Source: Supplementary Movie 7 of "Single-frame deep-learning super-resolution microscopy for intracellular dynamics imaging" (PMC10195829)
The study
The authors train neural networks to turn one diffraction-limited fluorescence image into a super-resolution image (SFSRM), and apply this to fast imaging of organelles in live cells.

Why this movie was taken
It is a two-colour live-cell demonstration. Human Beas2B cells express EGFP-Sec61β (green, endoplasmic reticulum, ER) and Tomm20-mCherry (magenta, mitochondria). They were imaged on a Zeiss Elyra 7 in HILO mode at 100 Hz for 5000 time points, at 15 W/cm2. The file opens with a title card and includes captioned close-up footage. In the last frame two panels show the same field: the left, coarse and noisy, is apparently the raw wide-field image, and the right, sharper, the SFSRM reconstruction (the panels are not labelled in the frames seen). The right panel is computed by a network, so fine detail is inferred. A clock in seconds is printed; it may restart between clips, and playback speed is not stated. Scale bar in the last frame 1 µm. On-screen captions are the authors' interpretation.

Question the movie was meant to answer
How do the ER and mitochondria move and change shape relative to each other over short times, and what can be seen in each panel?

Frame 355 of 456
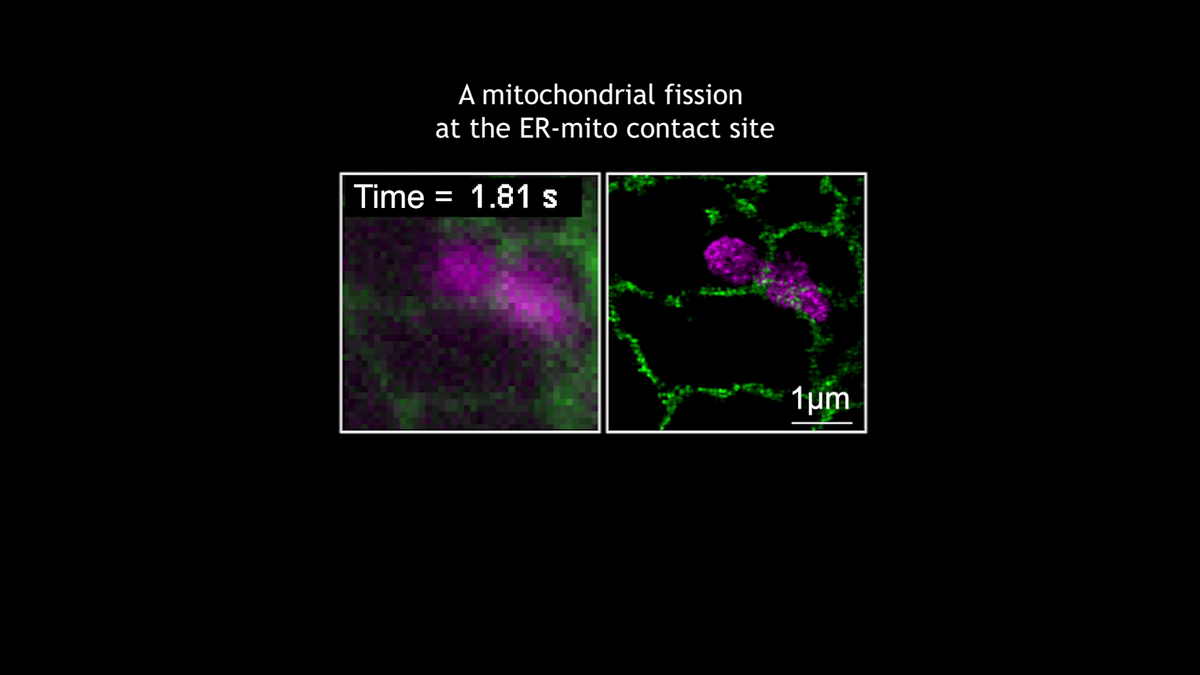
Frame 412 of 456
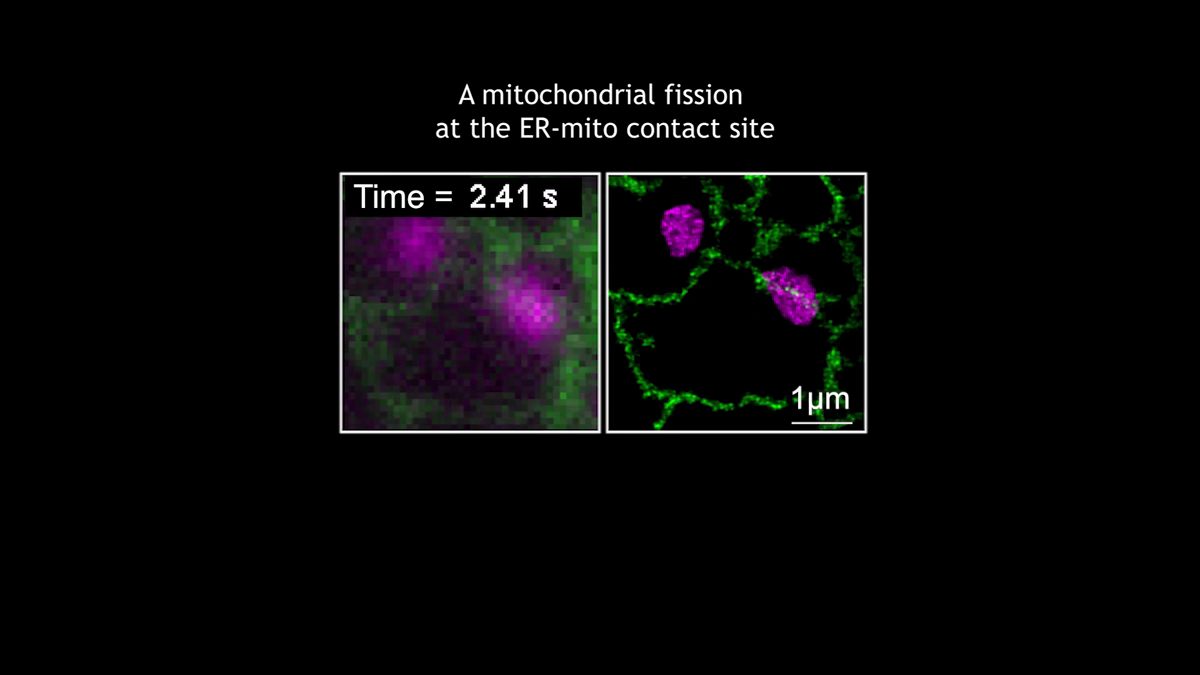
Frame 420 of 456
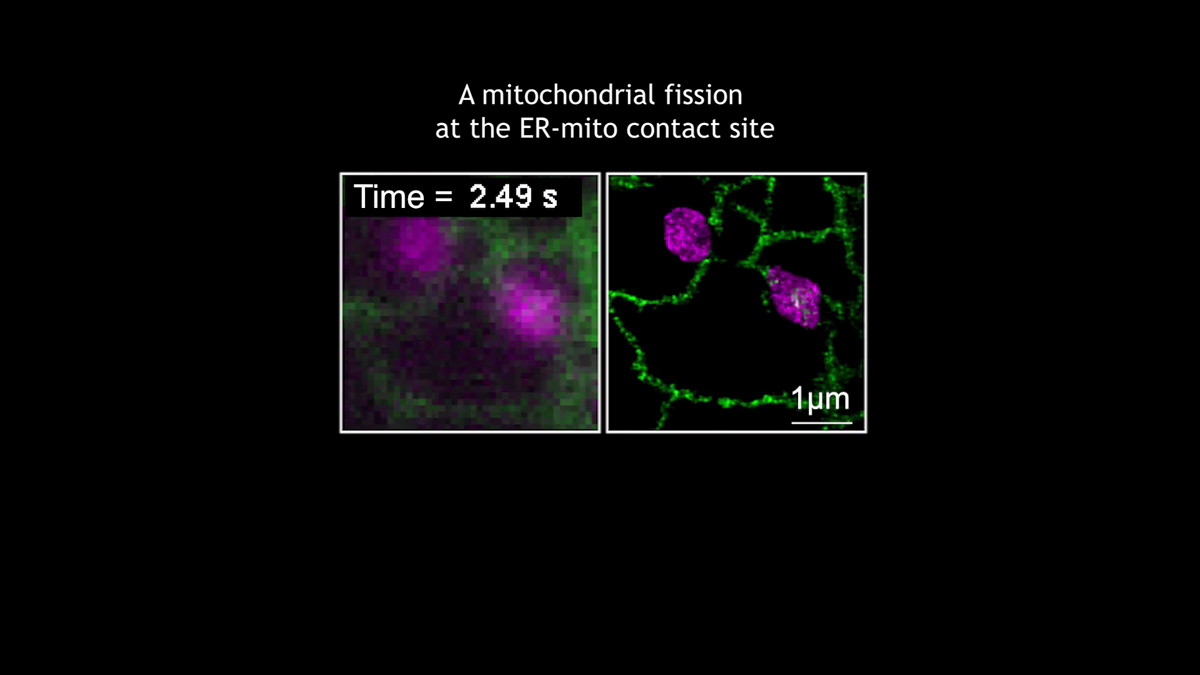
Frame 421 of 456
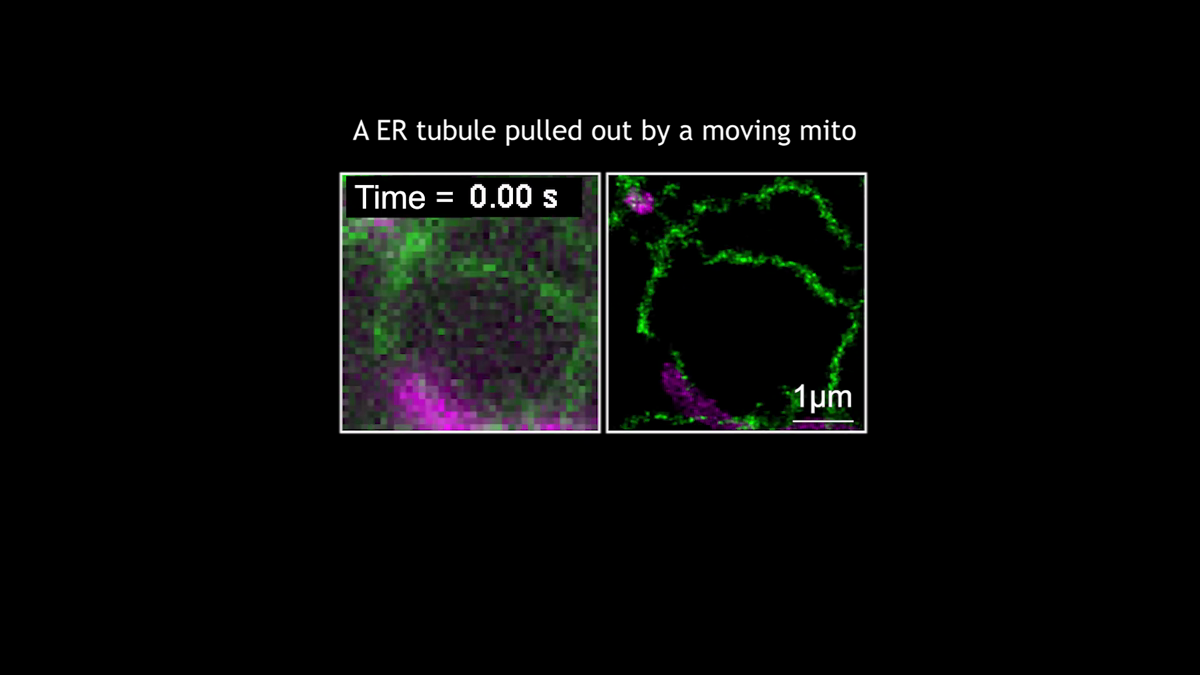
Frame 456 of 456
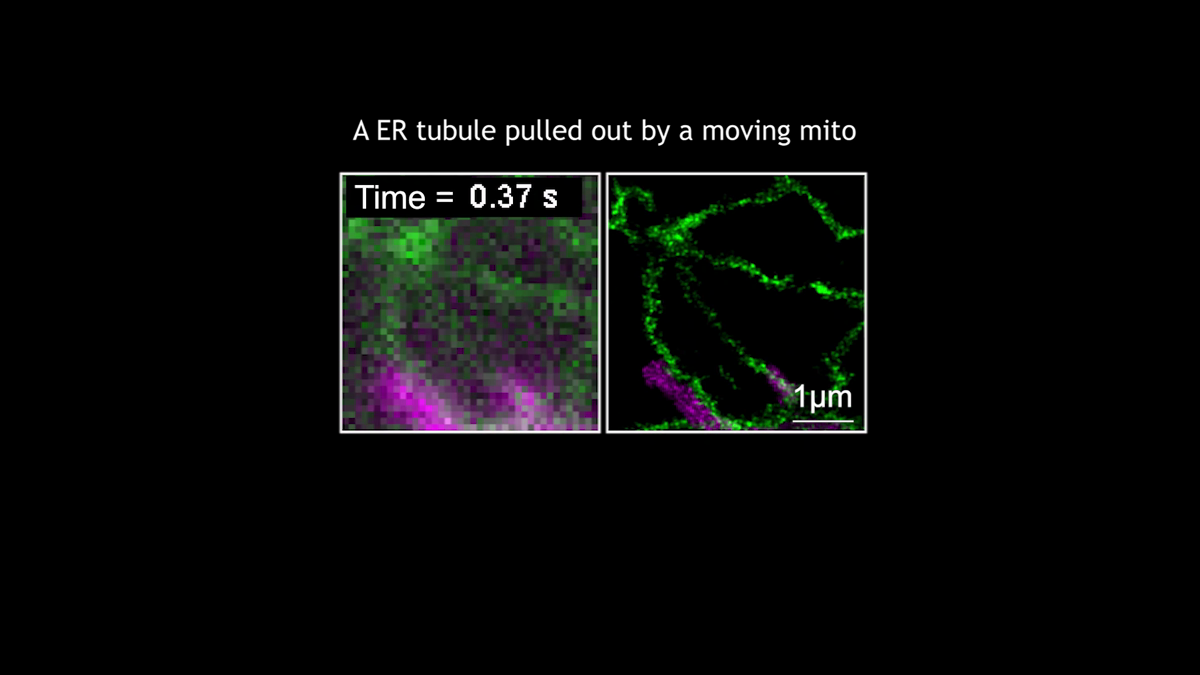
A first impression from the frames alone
A Tomm20 body pauses and then crosses an ER mesh faster than usual motor transport. Seen: the body passes the junction at about 0.10 s, sits in the open mesh near 0.23 s and is near the far side by 0.37 s. The notes measured nearly 4 µm at about 10 µm/s on average and over 15 µm/s in the burst, and the raw panel confirms the travel. Known: kinesin and dynein usually move cargo at a few µm/s or less. Inference: release of elastic strain, a sliding or buckling microtubule, or cargo whipped by a bent filament could explain a pause followed by a jump. A mistake in this clip's clock is not excluded by agreement in the other clip.

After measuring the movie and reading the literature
Small mitochondrion darts, stops, darts again
In one event, a small mitochondrial body trailed by a strand of endoplasmic reticulum runs, stops for about 0.05 s and runs again at a printed 13–16 µm/s, about ten times usual motor speed; the cause is untested and the clock is not independently verified.

What could not be tested comes first. The original time stamps are not available, the event could not be found in the overview, no microtubules are labelled, and there is one event in one cell. Cause and absolute speed therefore stay open.

The movement itself is real. A single Tomm20 spot can be followed through the second close-up, and it is plain in the raw wide-field panel as well as in the network reconstruction. From frame 428, where raw fits become usable, both panels agree: about 13 µm/s in a first run (0.08–0.16 s), almost no movement for 0.05 s, then about 15 µm/s in a second run to 0.34 s. The first reader's account needs one change: the body was already fast before it stopped, so it runs, pauses, turns and runs. Red noise is independent between frames, which excludes interpolation but does not set the frame interval. The body is not alone in the open mesh: in the reconstruction an ER strand follows it.

What the speed means depends on the clock. Supplementary Figure 30c shows the same event with matching times and the Methods state 100 Hz, but these are not independent. I used organelles as a rough clock, with mixed results. Against the clock, the ER loses correlation about 24 times faster per printed second than in Movie 1 in wide field and 8–12 times in reconstructions. For it, that gap shrinks to 2–3 times once the time mean is removed, and mitochondria change 1.2–1.4 times faster than in Movie 2 in wide field but about half as fast in reconstructions. The close-ups decorrelate about 1.6–2.3 times faster than the overview, so a tenfold error in the clips alone is unlikely. Cells, windows and display differ, so none of this is proof. I put a seriously compressed clock at 30%; tenfold compression would give about 1.4 µm/s, near the 1.2 µm/s of human dynein–dynactin.

If the clock is right, carriage by a sliding or bending microtubule is my leading inference. Elastic recoil fits less well, because the second run does not decay. Unusually fast motor runs are not excluded; the source paper reports vesicles at about 4 µm/s.

The paper shows this event as ER hitchhiking in stills and, in what I read, gives no speed or pause. Mitochondria hitchhiking on ER and tubulation at ER contacts are known. What is left as new is the course and printed speed of one event, of modest interest until the time stamps are checked.

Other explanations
1. Clock compressed, ordinary motor transport (about 30%). For: the ER gap with Movie 1; a tenfold correction gives about 1.4 µm/s, near the 1.2 µm/s of human dynein–dynactin. Against: the mitochondrial comparison with Movie 2, the smaller mean-subtracted ER gap, Methods and Suppl. Fig. 30c. A twofold error would still leave 6–8 µm/s.
2. Carriage by a sliding, buckling or whipping microtubule (about 40%). For: too fast for the dynein speed measured in cells, abrupt stop, turn. Against: no microtubule label; nothing in the clip shows a filament.
3. Motor runs at unusually high speed (about 20%). For: directed run–pause–run; the source paper itself reports about 4 µm/s instantaneous vesicle speed at 100 Hz. Against: still three to four times that.
4. Elastic recoil (about 5%). Recoil should decay; the second run keeps about 13–16 µm/s over about 0.1 s.
5. Two bodies, network artefact or drift (together about 5%). Against: continuous raw track; raw and SFSRM agree; the neighbouring mitochondrion's centroid shifts at most 11 px in y while the body moves about 180 px.

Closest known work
Nearest: PMC10195829, the source (opened): same event, shown as ER hitchhiking. Left as new: the speed and the run–pause–run course, from one event.
PMC11318672 (opened, passages): mitochondria hitchhiking on ER tubules moving on microtubules; the carrier is the ER, imaged over tens of seconds; no such speed in the passages returned.
PMC7478960 (opened, passages): KIF5B-driven mitochondrial tubulation at ER contacts; thin tubules, not a separate small body; no such speed in the passages returned.
PMC13016606 (opened, passages): dynein–dynactin about 1.2 µm/s in HeLa; the speed contrast.
PMC13015778 (search abstract only): proposes cargo co-migrating with moving microtubules, so the leading mechanism is a known idea.
Fast organelles swept by moving microtubules are known to me from memory only; my searches did not return such a paper.

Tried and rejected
Template matching to date the event in the overview: one orientation in a check, eight in a check. A check's best scores were 0.36–0.38 with no stable place; a recurring candidate was not the same field by eye. No positive control, so this does not show that the clip is from another cell. A check printed nothing; checks stopped with errors (partial output of 13 used, 19 redone in 25).
Microtubule tip motion as a clock: Suppl. Fig. 23 is another recording and slow; it cannot calibrate Movie 7.
Correction of my first report: I gave mitochondria as 1.5–1.7 times faster than Movie 2. A check gives about 1.2–1.4 in wide field and about half as fast in SFSRM. I had also left out the mean-subtracted ER comparison (2–3 times). Both weaken the clock-error rival, which I lowered from 45% to 30%.
Fig. 7e shows separation at about 1.2 s and the fission clip near 2 s (supplied frames); a different zero could explain it; unresolved.

